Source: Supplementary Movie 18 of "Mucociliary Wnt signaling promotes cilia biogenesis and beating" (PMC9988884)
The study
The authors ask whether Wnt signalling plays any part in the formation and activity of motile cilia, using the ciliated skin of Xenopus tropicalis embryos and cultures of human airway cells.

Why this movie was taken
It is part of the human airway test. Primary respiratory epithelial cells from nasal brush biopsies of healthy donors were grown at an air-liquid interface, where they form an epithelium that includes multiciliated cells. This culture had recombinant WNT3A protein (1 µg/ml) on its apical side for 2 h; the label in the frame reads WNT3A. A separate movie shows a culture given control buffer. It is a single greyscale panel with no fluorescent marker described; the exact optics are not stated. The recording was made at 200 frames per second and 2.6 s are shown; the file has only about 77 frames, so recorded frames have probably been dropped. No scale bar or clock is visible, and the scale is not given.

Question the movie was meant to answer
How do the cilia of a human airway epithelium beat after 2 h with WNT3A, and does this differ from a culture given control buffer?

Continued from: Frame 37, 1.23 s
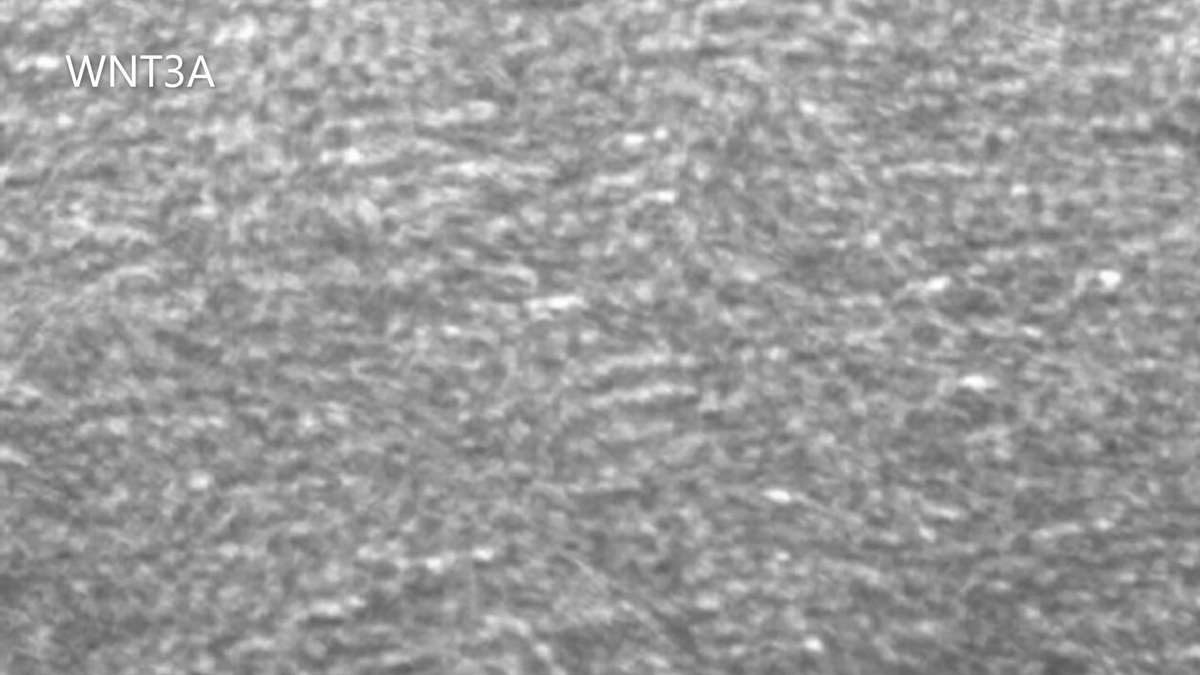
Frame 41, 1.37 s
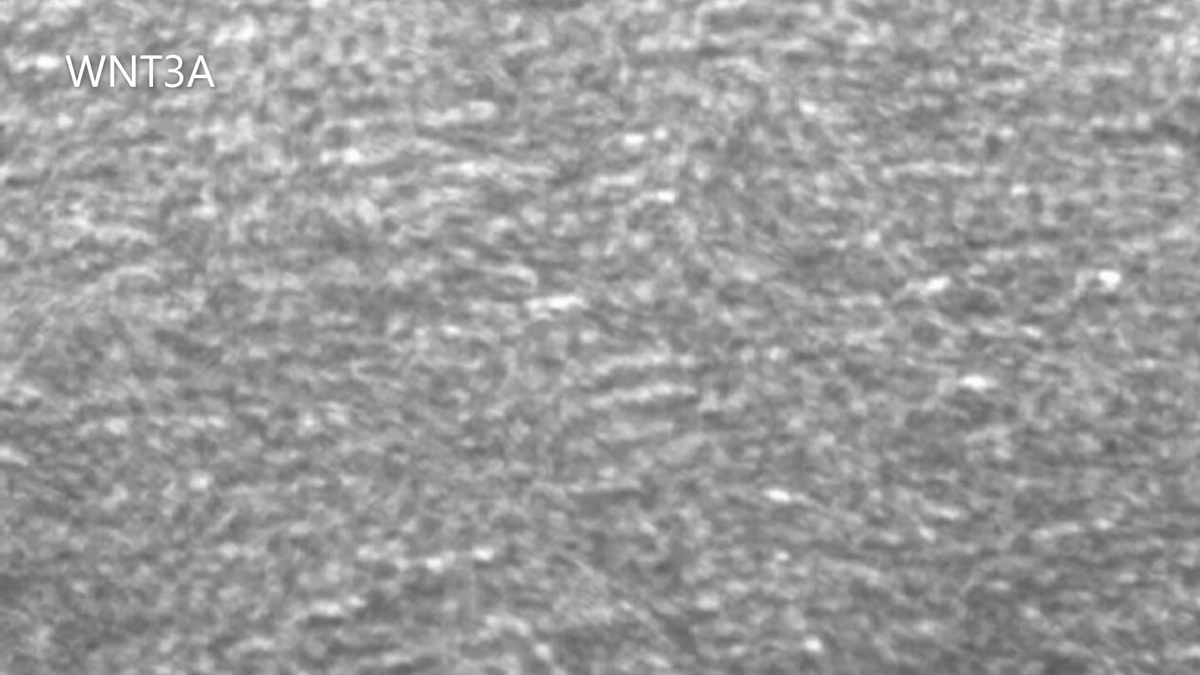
The cilia beat regularly, with no sign of a failing or disordered rhythm. The texture beneath the curved ridge and the spot beside the dark hollow go on cycling, while the ridge, the isolated bright spot below it and the stacked streaks near the centre keep their shape and position.

In some inherited dynein and axonemal defects, cilia make stiff, small or uncoordinated movements, or stop. A steady rhythm near 12 beats per second argues against immobile axonemes here, but a stiff stroke can also be fast and regular, and single shafts are not resolved. The movie therefore supports working dynein motors without proving a normal stroke. It does not yet separate an effect of WNT3A from the culture's own baseline.

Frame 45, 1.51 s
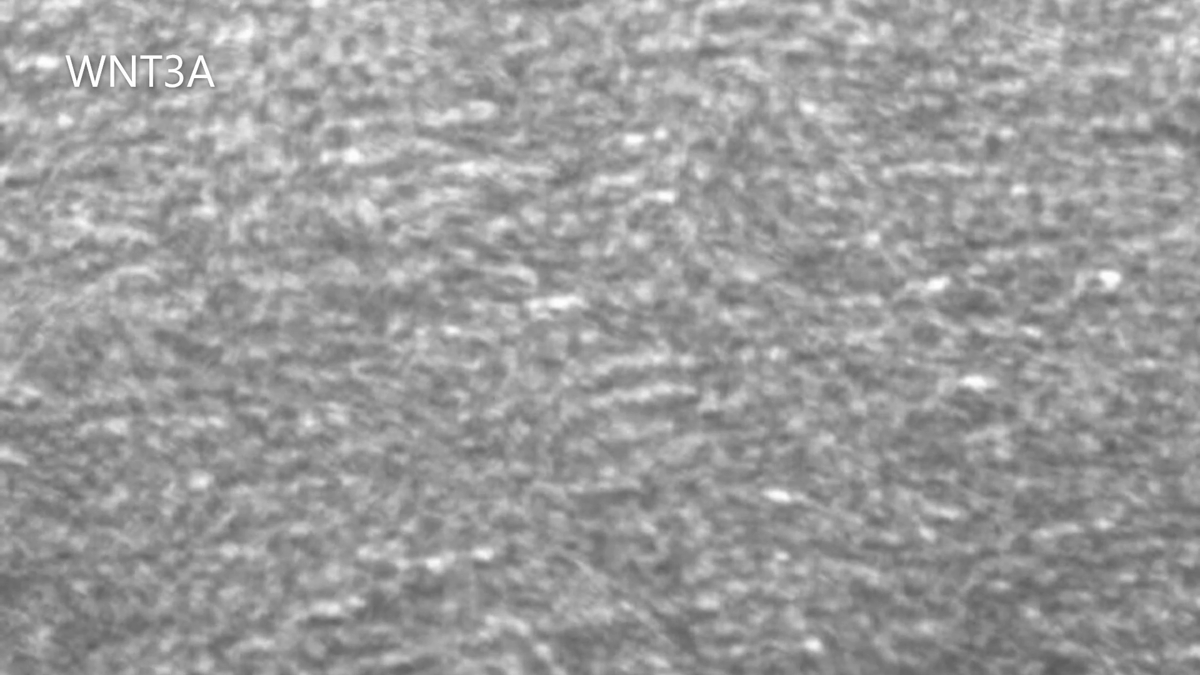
The cilia keep their pace of about 12 beats per second, so the culture looks active and well supplied. The patches flicker as before, and the curved ridge, the isolated bright spot below it and the short oblique streak beside that spot stay fixed, with nothing carried over the surface.

Temperature matters for judging this rate. Nasal cultures recorded at room temperature beat only 2 to 5 times per second in one study, against 5 to 17 at 37 °C in another (PMC12193728). A rate near 12 therefore suggests a warmed culture and falls inside the normal warm range. It could be ordinary for these donors or raised by WNT3A; the control culture, kept under the same conditions except for WNT3A, is what would tell these apart.

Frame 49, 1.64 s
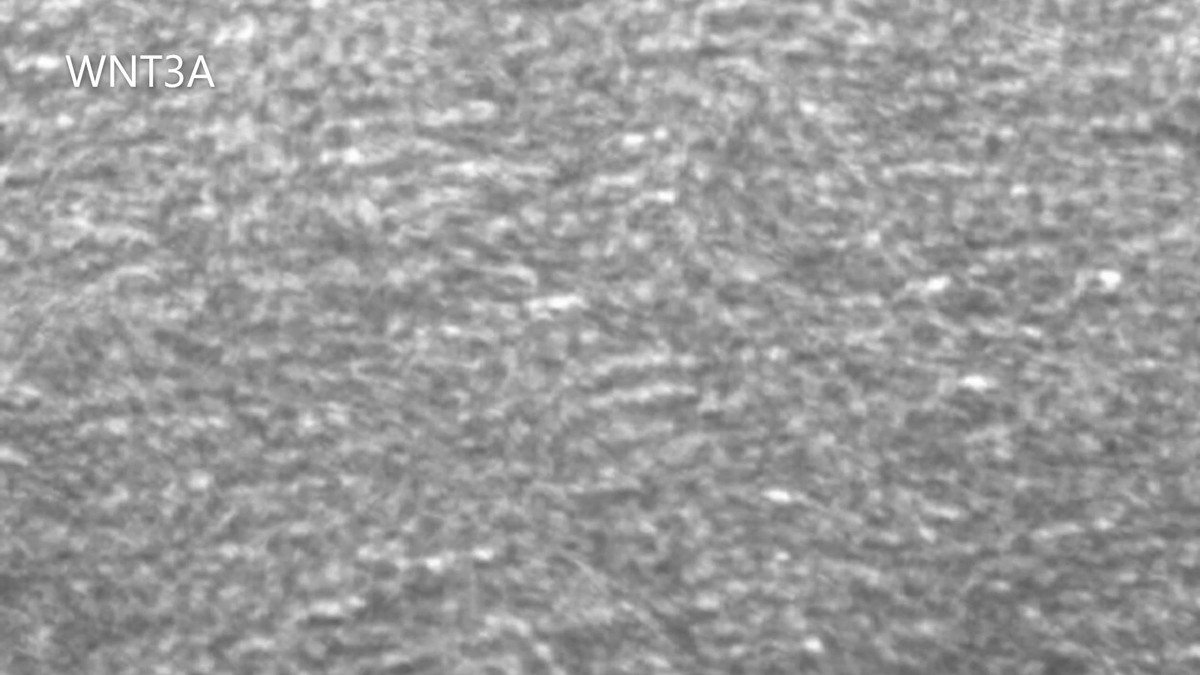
Beating is sustained, with no patch seen to start or recover. The flicker around the curved ridge stays as strong as before, and the ridge, the stacked streaks near the centre and the isolated bright spots hold their shape and place beneath it. A lasting, steady rhythm is what healthy multiciliated cells show, since their cilia beat continuously.

The control culture alone would not settle the effect of WNT3A. Beat frequency varies between fields, cultures and donors, so a difference between one treated and one untreated field would make an effect more likely without proving it. Paired cultures from several donors, ideally the same field filmed before and after WNT3A, would separate a change in beating from a field that was fast or slow already.

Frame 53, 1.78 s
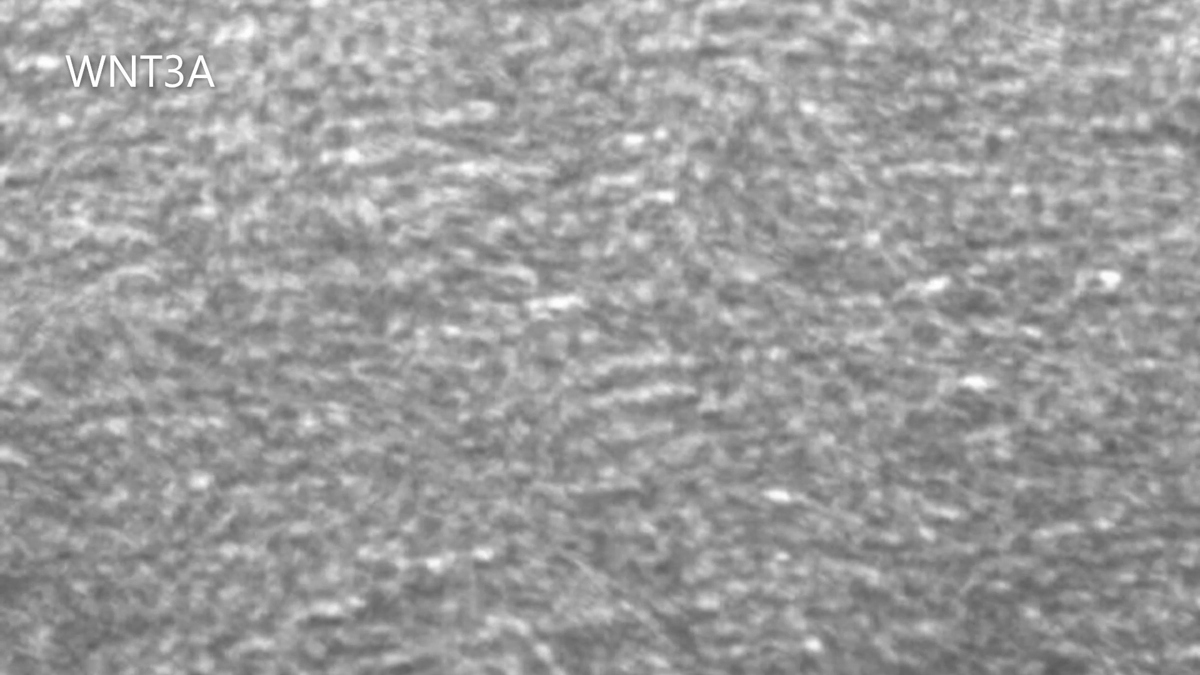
The cilia beat without pausing. In the 0.14 s since the last note, patches around the curved ridge pass through one or two more cycles, and the spot beside the dark hollow dims once or twice more. The ridge, the bright spot below it and the stacked streaks near the centre keep their shape and position.

This steadiness fits the way airway cilia work: each axoneme switches its own dyneins between opposite sides, so a cell needs no external trigger for every stroke, and outside signals mainly adjust the rate. WNT3A would therefore be expected to act as a slow change in a running motor, already complete or under way after 2 h, and not as an event within seconds. Nothing here changes over time in a way that would report it.

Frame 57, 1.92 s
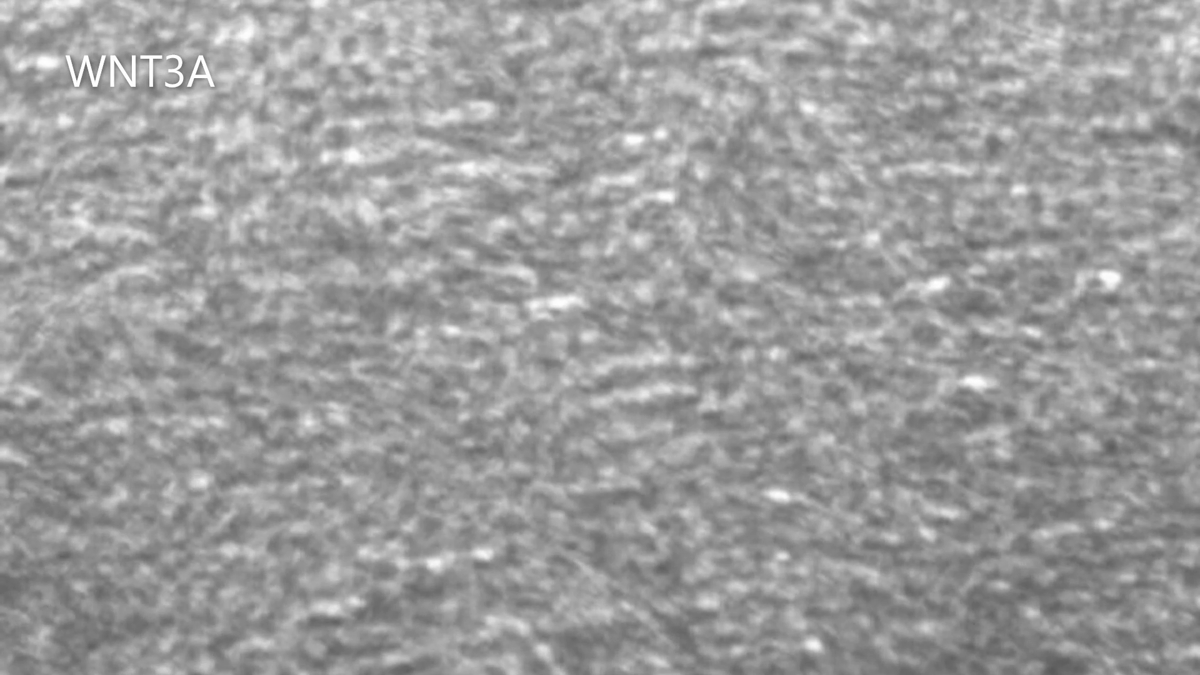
Ciliary beating continues as local flicker at about 12 to 13 cycles per second, while the curved ridge, the bright spot below it and the stacked streaks near the centre hold their shape and place. Nothing is carried across the surface.

How much more can be learned depends on magnification, which is not given. Beat frequency needs no scale, so it can be read here; stroke length, patch size and the number of cells in view cannot. The small patches that flicker in step could be parts of one multiciliated cell or whole cells. If the streaks were single cilia they would sweep a distance close to their own length, so their stillness suggests that they are surface folds or other fixed structures. Frequency alone does not show what WNT3A did.

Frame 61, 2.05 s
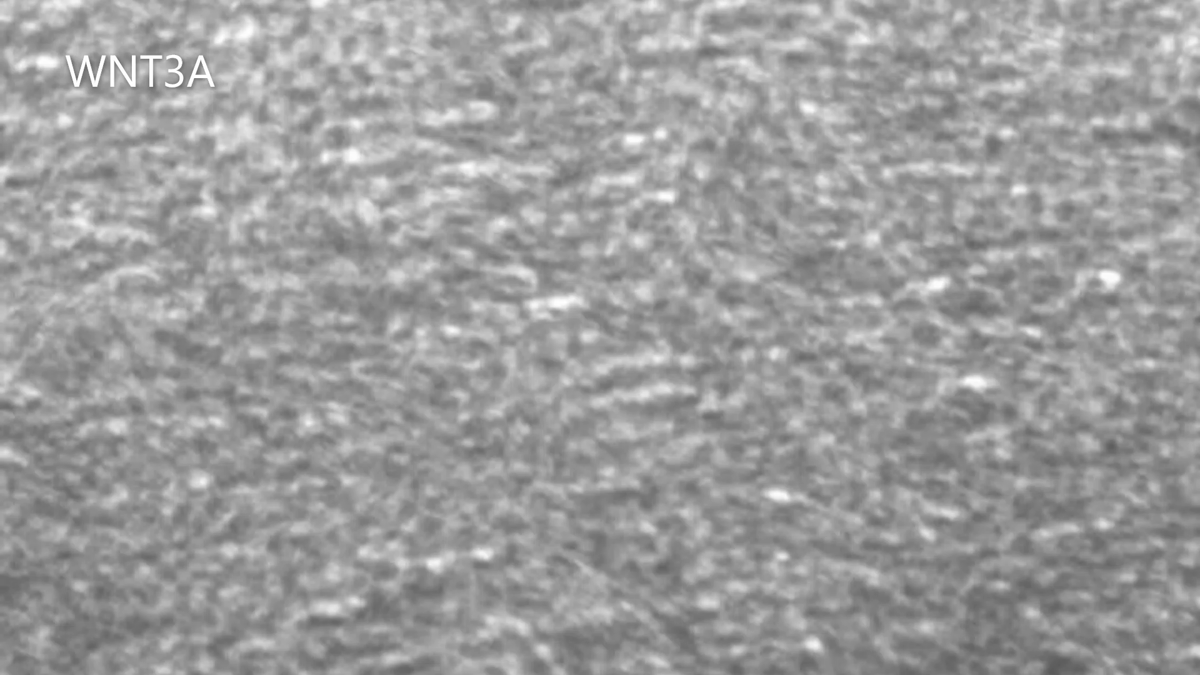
The cilia still beat at an unchanged rate, which tells us about the cells' energy supply. Dynein needs ATP for every stroke, and axonemes deprived of it stop, so about 12 strokes per second in most patches means that ATP is still reaching the axonemes after 2 h with WNT3A. The treatment has therefore not poisoned the beating cells, at least not enough to stop their motors.

The surface agrees: the curved ridge, the bright spots around it and the stacked streaks near the centre keep their shape, with no blebbing, rounding or shedding seen, although cell borders are not resolved. A slight jump in texture at the end of this interval is a compression effect. Washing out WNT3A and following the rate would show whether any change it made is reversible.

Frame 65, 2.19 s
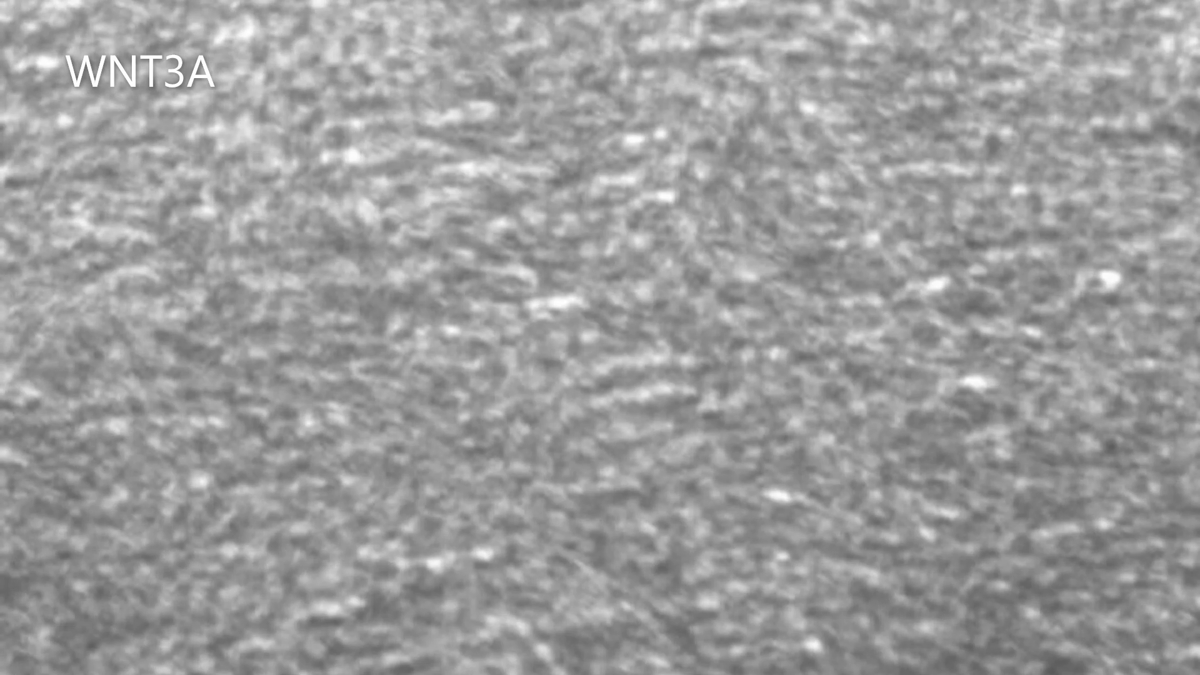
The epithelium keeps beating as before, with rhythmic flicker in the texture between the curved ridge, the bright spots around it and the stacked streaks near the centre, none of which move. No drift of material over the surface accompanies it. Either these features are attached, or mucus is absent or too firm to move, so beating here need not mean effective clearance.

I have taken for granted that the cells can sense WNT3A from the apical side. Polarised epithelia often sort receptors to one face, and in some cultured epithelia LRP6 is mainly basolateral, where tight junctions would keep out an apically added protein. A rapid effect on cilia would therefore probably need Frizzled and LRP5/6 on the apical membrane or on the cilia themselves. This movie shows neither receptor, so it cannot tell whether the pathway was engaged.

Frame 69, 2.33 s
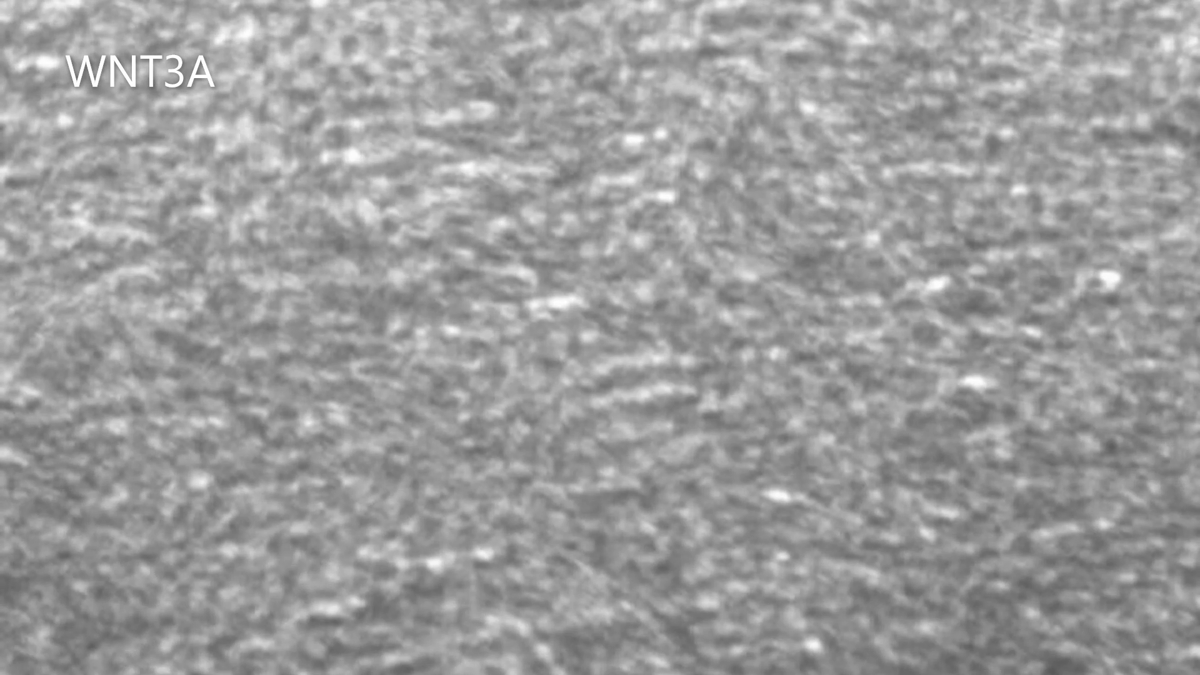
The cilia beat on at about 12 to 13 times per second, and each patch tends to keep its own rate: places that were faster early in the clip are mostly still faster now. The rate therefore seems to be set within each group of cilia. The curved ridge, the bright spots below it and the stacked streaks near the centre stay in place.

If WNT3A was sensed, one link to the axoneme could be GSK3, a kinase that Wnt signalling restrains in other cells. In mammalian sperm, whose tail has the same 9+2 axoneme, GSK3 activity is higher in immotile than in motile cells and is tied to the phosphatase PP1 (PMC6930163). Restraining it in airway cilia could thus plausibly speed them within 2 h without new transcription. That is a guess; the movie reports no GSK3 activity.

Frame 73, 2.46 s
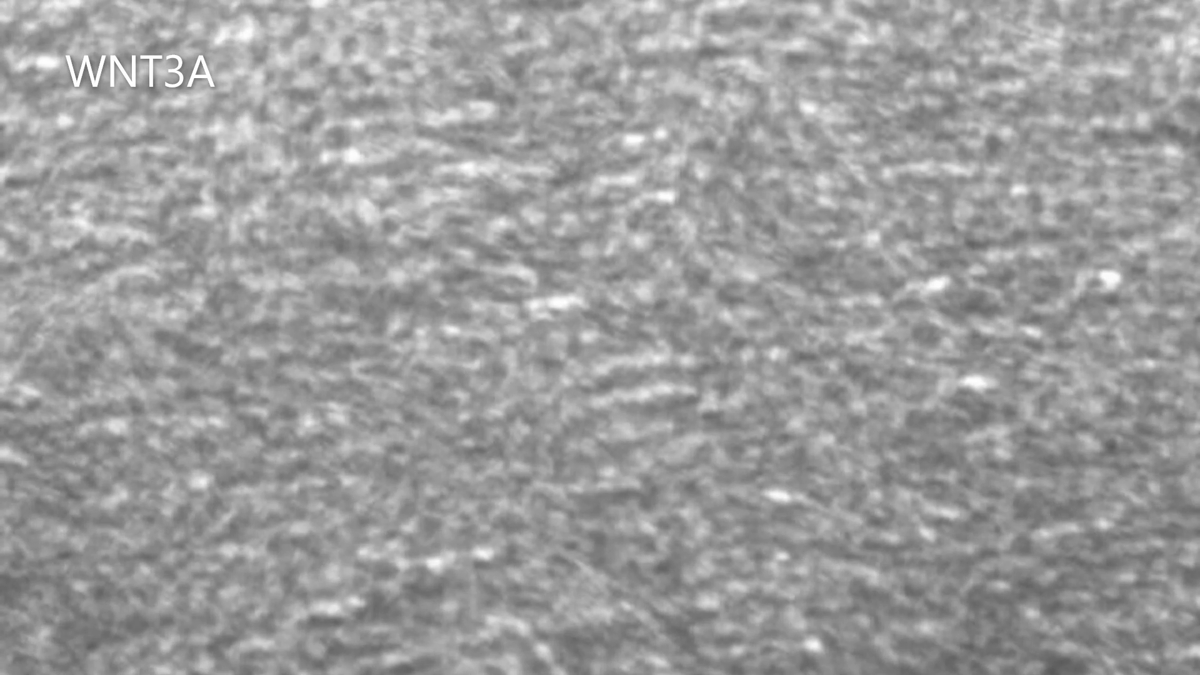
Near the end of the clip the cilia beat as they did at the start, with no patch seen to begin, stop or change rate markedly. The curved ridge, the bright spot below it and the rows of texture between them hold their shape and place under the flicker. The epithelium is in a steady state over these seconds, so any effect of WNT3A must be sought in the level of beating and not in a change during the recording.

Cyclic AMP acting through protein kinase A is known to speed airway cilia, including axonemes isolated from the cell (PMC12062082), so the beat rate can be set by phosphorylation at the axoneme itself. A Wnt signal reaching the same proteins could raise or lower it. The rate in the control culture is what would give the direction.

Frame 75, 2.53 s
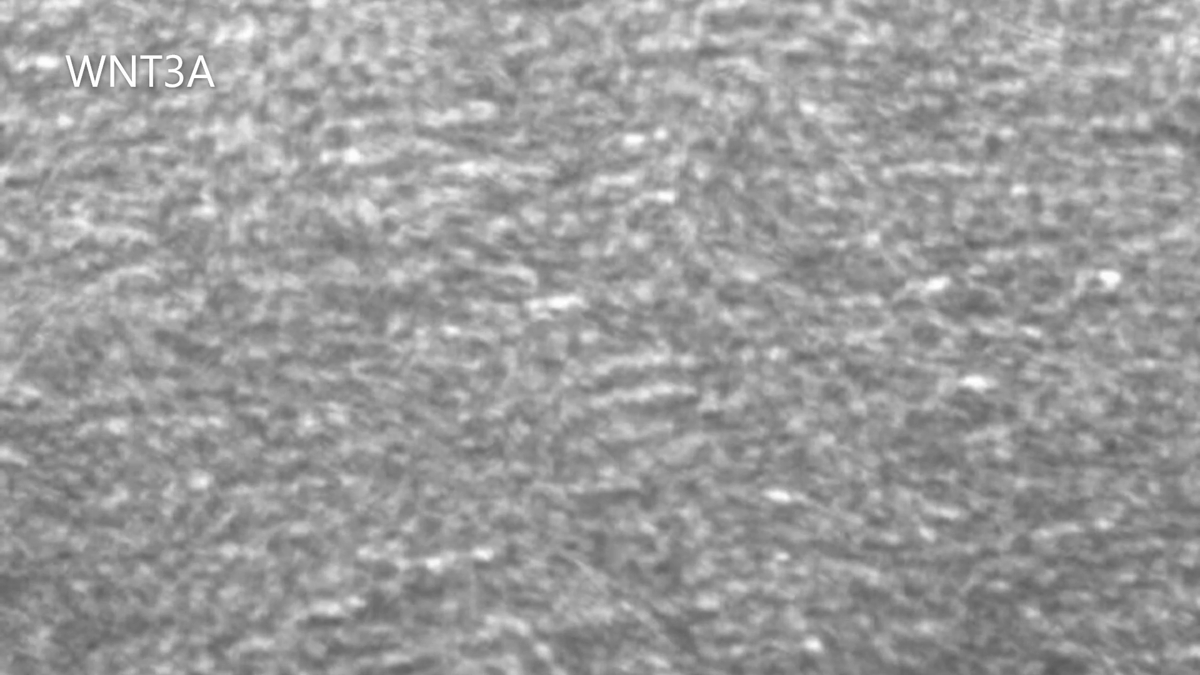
The epithelium is mostly active: over the clip so far, more than four fifths of the field shows a clear beat-like rhythm. The remaining patches, more common around the centre, show little or none. They may be secretory or other cells without motile cilia, or cilia out of focus, since cell types cannot be told apart here. The curved ridge, the isolated bright spot below it and the short oblique streak beside that spot stay fixed.

Rates differ between patches, with the middle half lying between about 11 and 13 beats per second. Some spread is expected when each cell sets its own pace, though a short clip also blurs each estimate. The best-supported reading is widespread, brisk and only locally coordinated beating after 2 h with WNT3A.

